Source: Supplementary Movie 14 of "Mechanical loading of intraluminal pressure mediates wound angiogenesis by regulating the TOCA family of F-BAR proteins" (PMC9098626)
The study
The authors follow the repair of severed blood vessels in zebrafish, and grow vessel sprouts from human umbilical vein endothelial cells (HUVECs) in a microfluidic device, to test how fluid pressure affects endothelial cells and vessel growth. In the device, HUVECs migrate into a fibrin-collagen gel and form hollow branches. Hydrostatic pressure can be applied inside the branch (intraluminal), in the surrounding gel (extraluminal), or both.

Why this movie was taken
It belongs to a set recording the acute response of branch shape to each kind of loading. From the text order, this one is most likely extraluminal pressure alone (about 1.2 mmHg in the paper), but its caption does not say so. Single panel, differential interference contrast (DIC), no fluorescent marker. The methods give 10 frames per second for such recordings; 200 frames would be about 20 s if none were dropped. No clock, scale bar or mark of pressure onset is visible in the frames supplied.

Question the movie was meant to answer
Does the shape or width of the branch change when pressure is applied, and if so, how and how quickly?

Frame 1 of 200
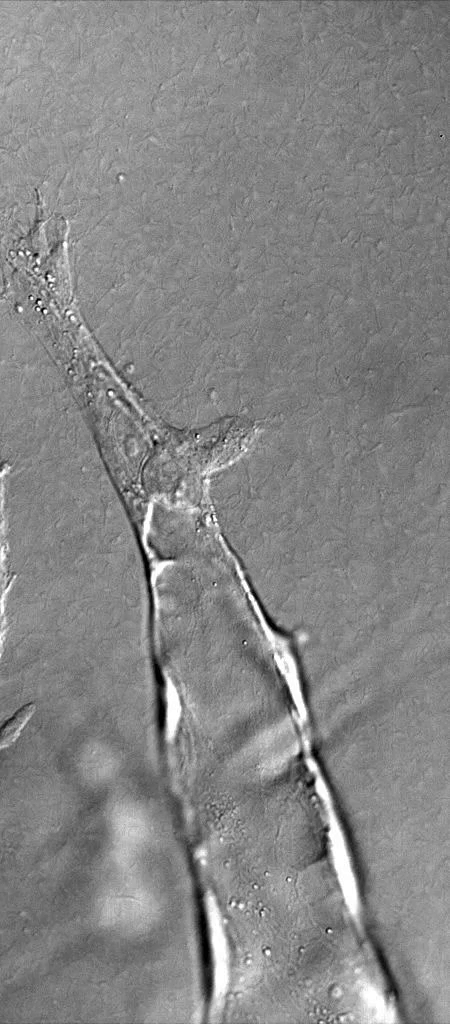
HUVECs have invaded the fibrin-collagen gel collectively and built a hollow branch. A thin endothelial wall encloses the broad, tapering lumen, and the wall thickens into spindle-shaped swellings where cell bodies, probably with their nuclei, bulge inward. The lumen appears to end just behind a short side protrusion. Beyond it, the leading cells form a narrow, granular stalk with no clear cavity, ending in fine protrusions that reach into the matrix. In sprouts generally, such leading cells pull on the matrix while the cells behind them shape and maintain the lumen.

The branch's width should depend on the pressure difference across its wall, the tension in the endothelial cells and their cortex, and support from the surrounding gel, to which they adhere. A higher pressure inside should stretch the wall outward; a higher pressure outside, the likely test here, should push it inward unless fluid crosses the wall or gel quickly enough to equalise the pressures.

For now the branch is open: its opposing walls are well separated, nearly smooth and continuous along most of their length, with no sign of collapse. Small granules over the lumen probably lie in endothelial cells above or below the focal plane and may help track wall movement. With pressure onset unmarked, this is only a provisional unloaded baseline.

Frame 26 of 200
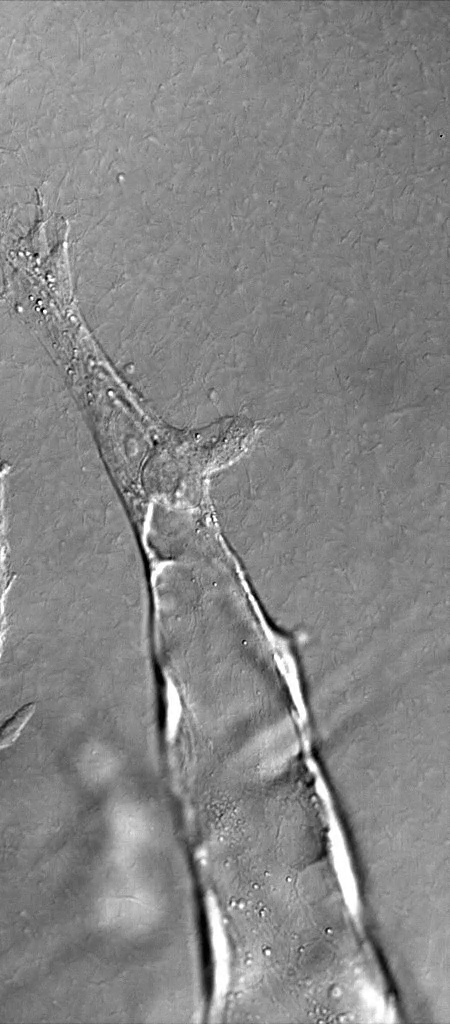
The branch holds its width and shape over this interval, nominally about 2.5 s. Its opposing endothelial walls stay equally far apart, and the bulging cell bodies, the lumen's end and the leading stalk keep their places. The granules overlying the lumen also show no consistent inward or outward shift, so there is no sign that the wall is being stretched or pushed in.

By the end, an oval outline, probably a nucleus, is somewhat clearer in the endothelium overlying the wide part of the lumen, and rounded outlines in the stalk near the side protrusion sharpen a little too. Because the side walls have not moved, this is more likely a slight change of focus than a deformation, though a small vertical movement of the branch cannot be excluded.

Either pressure has not yet been applied, or the forces across the wall remain balanced. Seconds are also too short for much cell migration, so this still serves as the baseline.

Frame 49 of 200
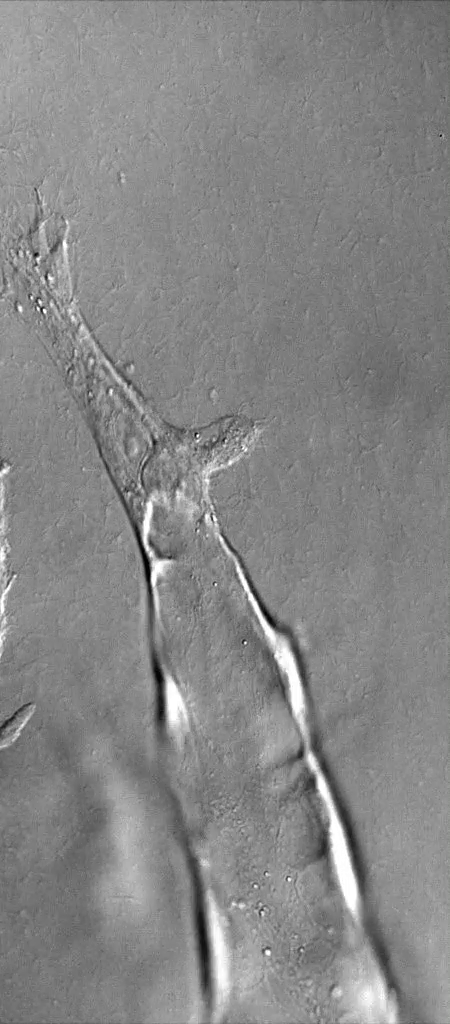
The branch stays open at an unchanged width, within about 1% of its starting calibre, so the endothelial wall still shows no measurable response to pressure. The end of the lumen, the side protrusion and the leading stalk stay in place.

What changes is the gel and the depth of the tissue in view. Until now straight streaks ran from one wall into the matrix, in line with a pale band over the lumen. They fade over nominally 1 s, almost vanish about 4 s into the recording, partly return, then fade again by the end, with the folds over the lumen and the blurred structures outside the branch softening in step. The gel far from the branch changes much less, so a vertical movement of the branch and the gel around it fits better than focus drift alone, although the stalk also softens a little at the end.

Fluid entering the gel could lift or tilt it this way, but so could handling of the device. The streaks were there before any change in calibre, so they probably reflect matrix strained or aligned earlier by the sprout. If loading has begun, the wall and its attached gel have so far resisted collapse.

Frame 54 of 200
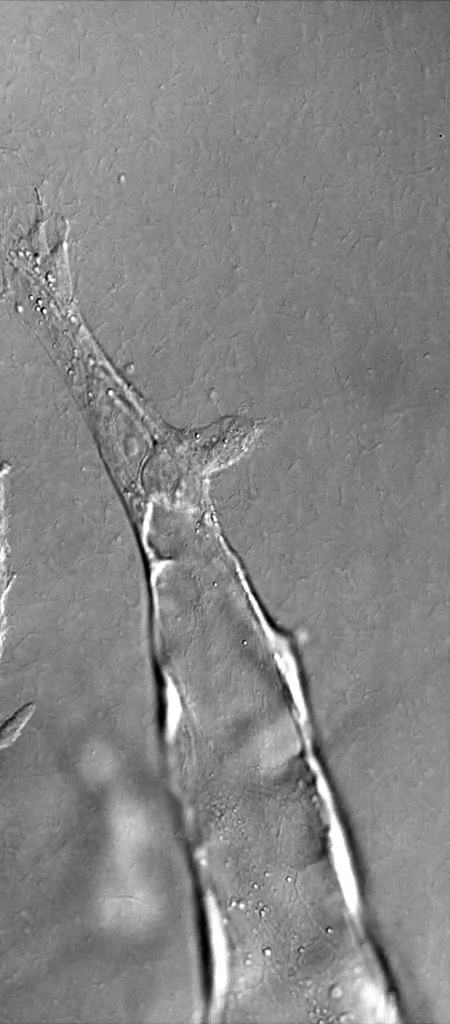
The branch still keeps its width and open lumen, and the endothelium shows no stretching or collapse over this nominal half second. What shifts is the depth in focus: the spike on the outer wall, the granules over the lumen and the fine folds beside the wall sharpen together, mostly within the first two or three frames, then hold fairly steady. Blurred structures in the gel outside the branch change in step, and the leading stalk and side protrusion stay in place. Such a fast, shared change is best explained by a small vertical movement of gel and branch together or a focus adjustment, since HUVECs could hardly remodel their shape this quickly.

The smooth, pale area against one wall, now better defined, lines up with the faint gel streaks on the far side of that wall. It therefore probably belongs to matrix strained above or below the branch rather than to a cell body bulging into the lumen. Any load applied so far has been borne without a measurable change in calibre.

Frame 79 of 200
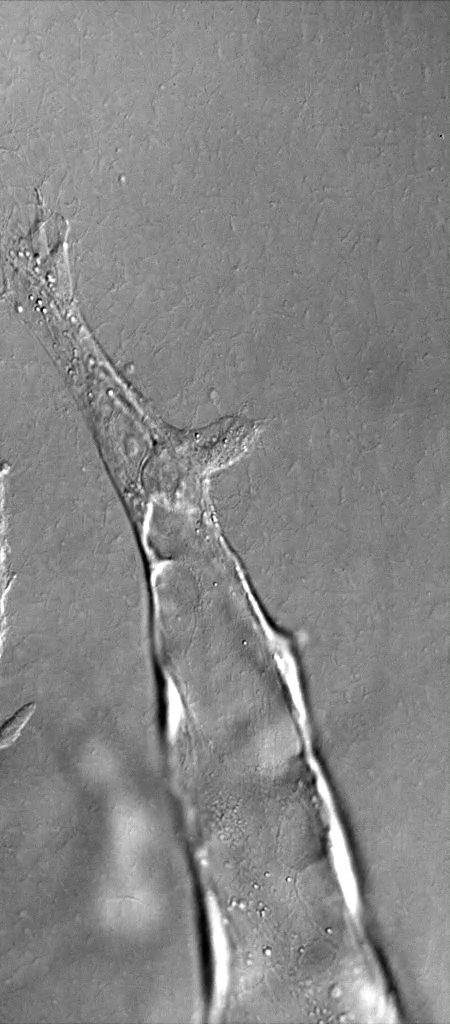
The branch keeps its calibre for another nominal 2.5 s, so its endothelial wall still shows no measurable inward or outward response. The side walls stay equally far apart, and the granules in the endothelium crossing the lumen keep their spacing, which argues against stretch or shortening of that sheet in the image plane.

The cells of this sheet become easier to see, gradually: a granule-rich patch sharpens in the wide part, and smooth ovals, probably nuclei, stand out beside one wall, farther back and near the lumen's end. They suggest that several flattened HUVECs line the lumen here. Because the gel texture and the blurred structures outside the branch also change slightly, a small focus drift is the likelier cause. A slight vertical flattening of the lumen could also bring these cells into focus, and this view cannot exclude it.

Either loading has not begun, or wall tension, gel support and pressure equalisation are keeping the branch open.

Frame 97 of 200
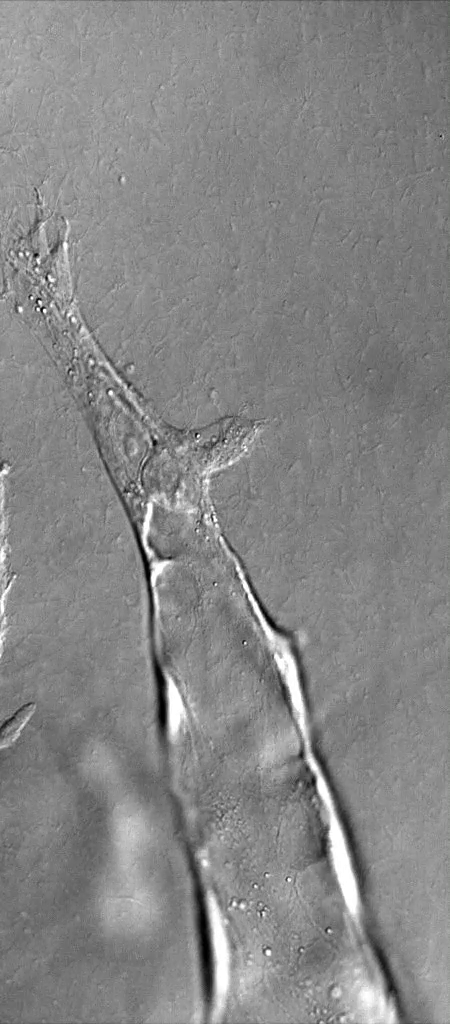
The endothelial wall still holds the branch open at the same calibre over a nominal 1.8 s. The opposing walls, the lumen's end and the leading stalk stay in place, and the granules in the sheet over the lumen keep their spacing, so these HUVECs are neither stretched nor squeezed measurably in this plane.

The main change is in the smooth, pale area against one wall and the gel streaks in line with it: their contrast strengthens slightly, then drops quickly within the last three frames. Blurred structures in the gel change shape at about the same time, while the granules stay sharp. That suggests gel at another depth shifting slightly, or an optical change, rather than the wall deforming.

Gel movement at the start of loading is possible, but unproven.

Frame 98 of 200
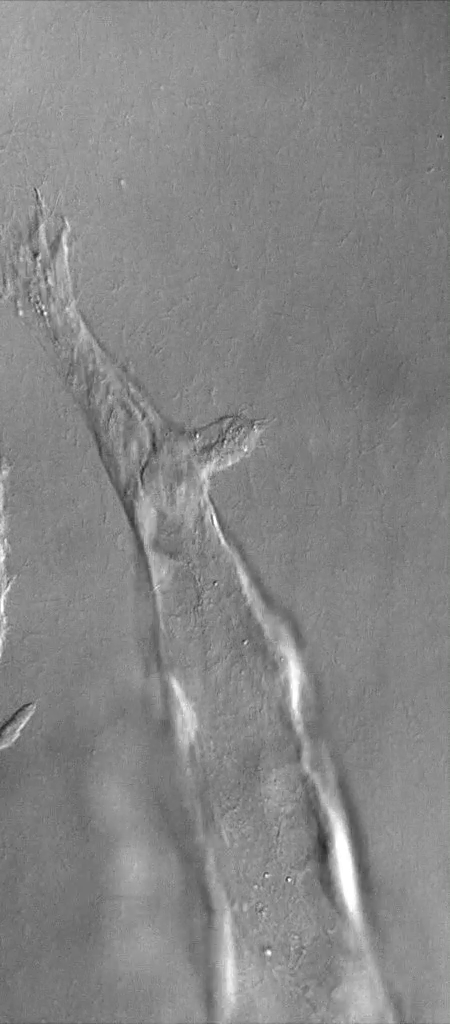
The branch jolts sideways and narrows slightly, the first clear sign that the endothelium is being loaded. One side wall moves inward along most of its length, while the opposite wall in many places moves a little outward. Much of the motion is therefore a shift of the whole tube; its calibre falls by only about 4% on average and by up to about 8% in the middle stretch, and the lumen stays open. The spindle-shaped cell bodies in both walls also shift slightly toward the base, as do the blurred structures in the gel, whereas the side protrusion barely moves.

Nominally this takes 0.1 s, too fast for HUVECs to remodel or crawl. It is more likely passive: a sudden pressure change displaces the gel and carries the compliant wall with it, squeezing the tube a little. This fits extraluminal loading, though pressure onset is unmarked and dropped frames could hide a slower step.

The branch and stalk blur strongly too, so vertical movement contributes and the exact narrowing is uncertain. A few isolated granules stay exactly put while the walls move, so my earlier use of granules as endothelial tracers was partly unreliable.

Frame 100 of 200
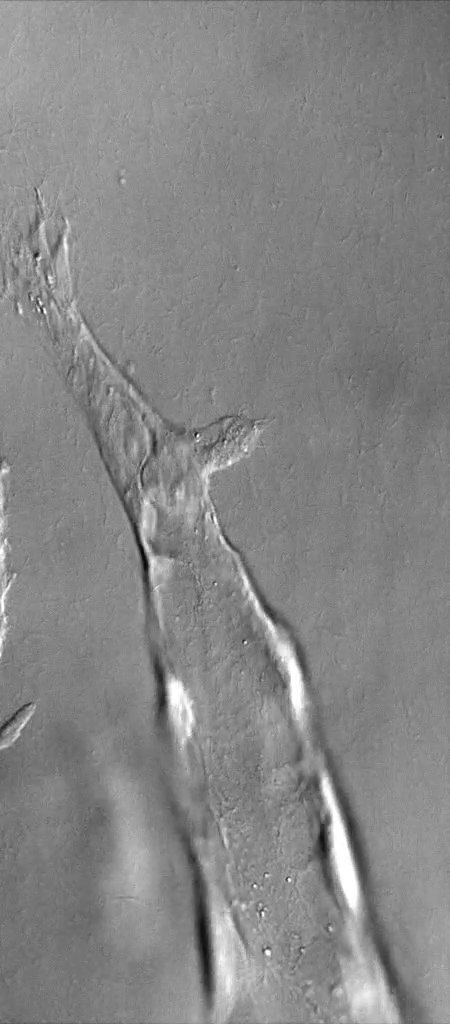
The branch re-expands almost as abruptly as it narrowed, so the compression did not persist. In its middle stretch, the wall that had been pushed in moves back outward, and a kink in the opposite wall straightens and shifts outward too, widening the lumen locally by roughly 5% and returning its mean calibre to the value before the jolt. Most of this happens in the last nominal 0.1 s, while the side protrusion holds still.

Such speed fits passive elastic recoil of the endothelium and its attached gel, probably as the pressure difference across the wall relaxes or briefly reverses; the straightened kink suggests a slack wall pulled taut again. The stronger contrast along both walls could mean a rounder lumen, though vertical movement could also cause it. Isolated granules and a fine line inside the wall stay put, so they may belong to cells or material anchored at another depth.

My earlier reading of extraluminal loading is now weaker: a brief pressure disturbance, or the start of intraluminal loading, is also possible.

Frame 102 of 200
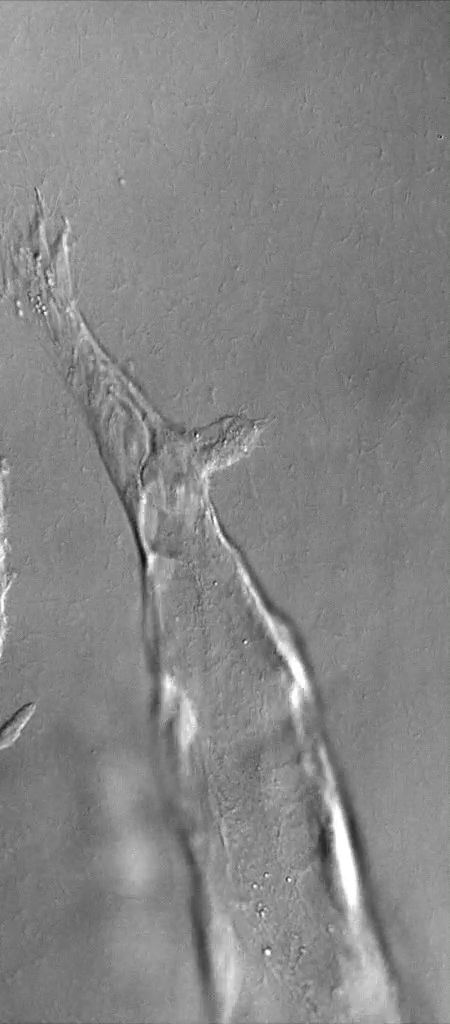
The endothelial tube overshoots its starting calibre slightly, by 2-3% on average, so the rebound was more than a return to baseline. In the first nominal 0.1 s, the wall on the side of the blurred gel structures moves slightly farther out and its spindle-shaped cell body looks slimmer and tighter against it, as if the wall were pulled taut. In the next, that cell body and parts of both walls appear doubled, while the outer outline stays about as wide.

A doubled outline in a single frame is more likely the tissue moving during the exposure than a cell splitting. The overshoot suggests that the pressure difference across the wall briefly reversed, or that gel and branch are still swinging after the jolt. Blurred gel structures also break up and oval outlines in the stalk sharpen, so a shift in depth contributes and could account for some of the apparent widening. The side protrusion and isolated granules hold position. The wall is clearly responding, but the direction of the load remains unresolved.

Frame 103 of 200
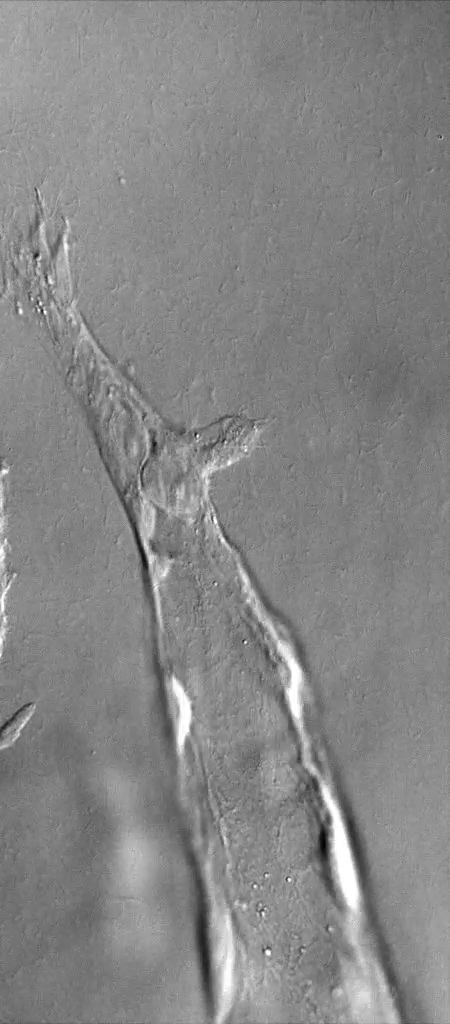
The endothelial tube draws in slightly and its wall settles into a wavier shape. The change in calibre is small, about 2% on average and up to about 5% where the wall opposite the blurred gel structures steps inward and becomes kinked and scalloped. Beside the blurred structures, the wall and its spindle-shaped cell body form a single, compact outline that lies slightly inward. The branch hardly changes near its base, and the lumen stays open, overall about as wide as before the jolt.

A kink without much loss of calibre suggests a compliant wall that has gone slack locally and folds between its thicker cell bodies. The separation between its inner face and outer outline could be wall buckling away from its gel support, but sharper edges and altered gel blur make wall edges at two depths more likely.

A small inward step after an overshoot fits a tissue still oscillating after a sudden disturbance, or outside pressure rising again. It favours neither sustained extraluminal compression nor sustained intraluminal inflation. The side protrusion holds its position.

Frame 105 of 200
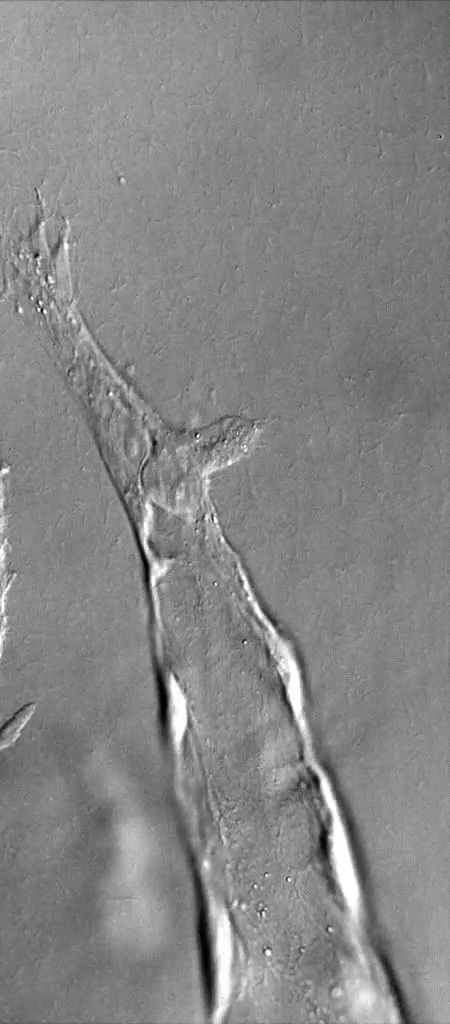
The endothelial tube keeps nearly the same calibre, within about 1%, and recovers no further. Both walls lie marginally farther inward along parts of their length by the end, leaving the branch almost exactly as wide as before the jolt. The main change is that the walls regain contrast and sharpness: the one opposite the blurred gel structures smooths into a cleaner line with a sharp kink, from which a dark crease extends into the sheet over the lumen.

Sharpening of walls and stalk together suggests that the gel and branch are settling back vertically after the disturbance. The kink at unchanged calibre probably marks a place where the wall is slack or unevenly supported between cell bodies. Stronger contrast along both walls, extending toward the lumen's end, could also mean a rounder lumen, but the altered gel blur points to depth.

The inner face and outer outline have merged again, as expected if they were wall edges at different depths rather than wall detached from gel. Load direction remains uncertain, while the side protrusion stays put.

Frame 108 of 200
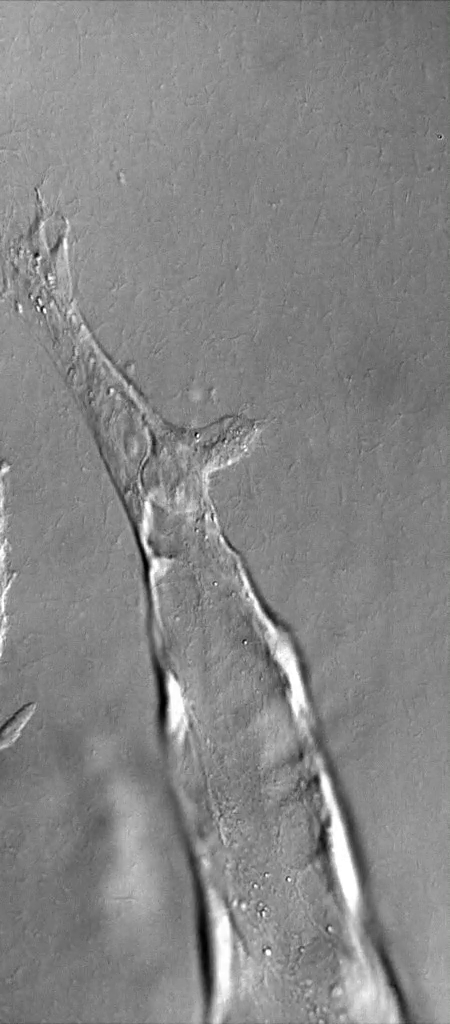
The endothelial tube widens slightly in its middle stretch as the slack at the kink is taken up. The wall opposite the blurred gel structures loses its sharp kink and moves outward, widening the lumen there by around 5%, while the mean calibre rises by only about 1%. The wall beside the blurred structures barely moves. The change is stepwise: the kink softens in the first nominal 0.1 s, little changes in the next, then the kinked stretch moves out in the last. The base, side protrusion and isolated granules barely move.

This fits passive unfolding of a slack wall as the pressure difference across it shifts outward. Short, dark creases remain in the sheet beside that wall, probably residual wrinkles. The spindle-shaped cell body opposite frays at its rear end, but blurrier walls and altered gel blur suggest that depth contributes. The tube now has its original calibre, which argues against sustained compression so far, without excluding a brief extraluminal pulse.

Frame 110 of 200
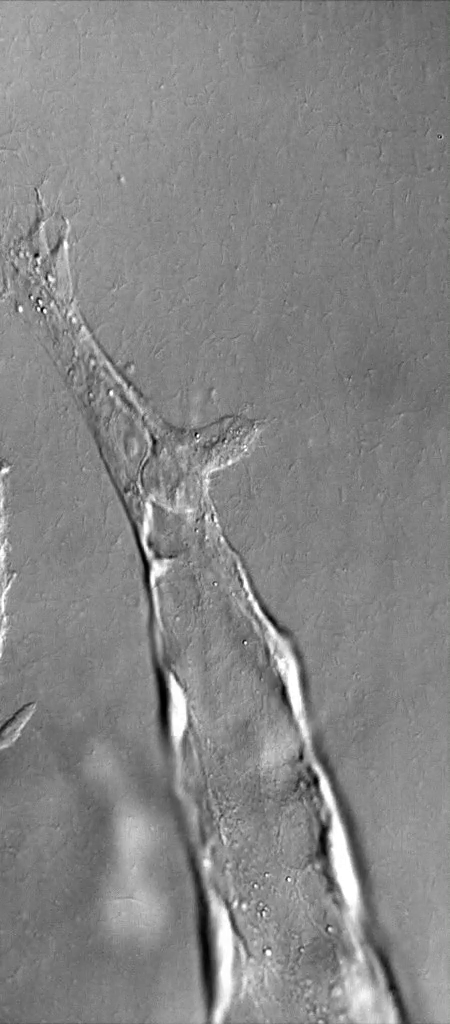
The endothelial tube narrows slightly again in its middle stretch, reversing the widening just seen. After a nominal 0.1 s with almost no change, both side walls move inward within the next 0.1 s, taking about 3-4% off the middle calibre and about 2% on average, and the lumen stays open. The wall opposite the blurred gel structures kinks again where it is thin between two spindle-shaped cell bodies, close to its earlier kink. The other wall becomes indented just behind its cell body.

Thicker cell bodies probably bend less, so the thin stretches between them act as hinges when the wall goes slack. The base, side protrusion and isolated granules barely move, and the walls sharpen as the gel blur changes, so some depth change contributes.

The branch is still about as wide as before the jolt, so this is another small swing around its original calibre rather than a lasting compression. Fluctuating pressure, inside or outside, or gel that is still moving would all produce it.

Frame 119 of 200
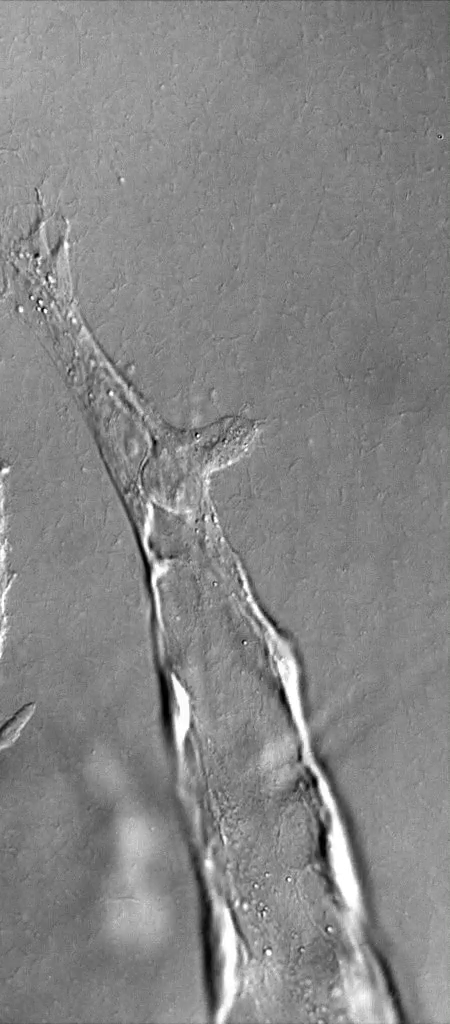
The endothelial tube stays close to its original calibre for most of this nominal 0.9 s, about 1-2% narrower, then begins to narrow in earnest. In the last 0.2 s both walls move inward, taking about 2% off the mean calibre and about 3% off the middle stretch. The lumen stays open. Both walls closing in together is a squeeze of the tube rather than the sideways shift that dominated the first jolt.

The wall opposite the blurred gel structures keeps its kink between two cell bodies, and from mid-interval faint straight streaks again run from near it into the gel, strongest at the end. Inside, the pale area beside the kink divides into two lobes separated by a crease. Streaks lay at this place at the start of the recording, so loading did not create them; their somewhat different pattern now suggests that the matrix has been strained afresh. A depth change could also bring them back into view, and walls and gel do sharpen together.

This strengthens the case for higher outside pressure, though a fall in lumen pressure would look similar. The leading stalk and side protrusion stay put.

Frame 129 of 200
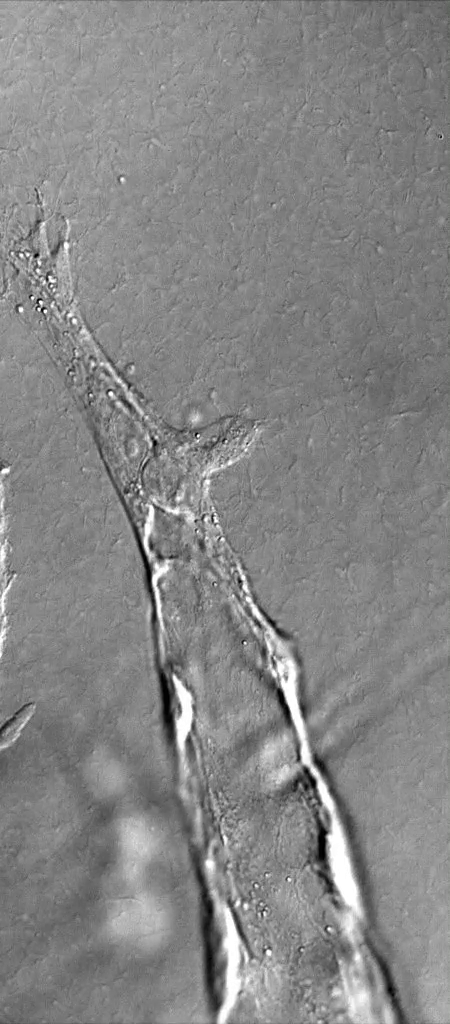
The endothelial tube completes its main narrowing and then steadies, so the inward load is now sustained. Both walls move farther in, fastest in the first nominal 0.2 s and ever more slowly after that, until the calibre levels off at about 95% of its unloaded value, and about 92% in the middle stretch. The kink between the two cell bodies persists and the lumen remains open. This decelerating approach fits a wall and gel that yield until tension and matrix support balance the pressure.

Strain or wrinkling in the gel increases alongside. The streaks beside the kink strengthen and lengthen into the matrix over the whole interval, briefly weakening about 0.4 s in. Similar dark bands lie over the lumen, roughly in line with them, and in the gel beyond the opposite wall. They look like a broad gel fold passing above or below the branch, with the kink perhaps forming where it crosses.

Granules near the side protrusion and texture throughout the gel sharpen too, so part of the stronger contrast is optical or a small depth change. The plateau favours maintained external pressure over oscillation.

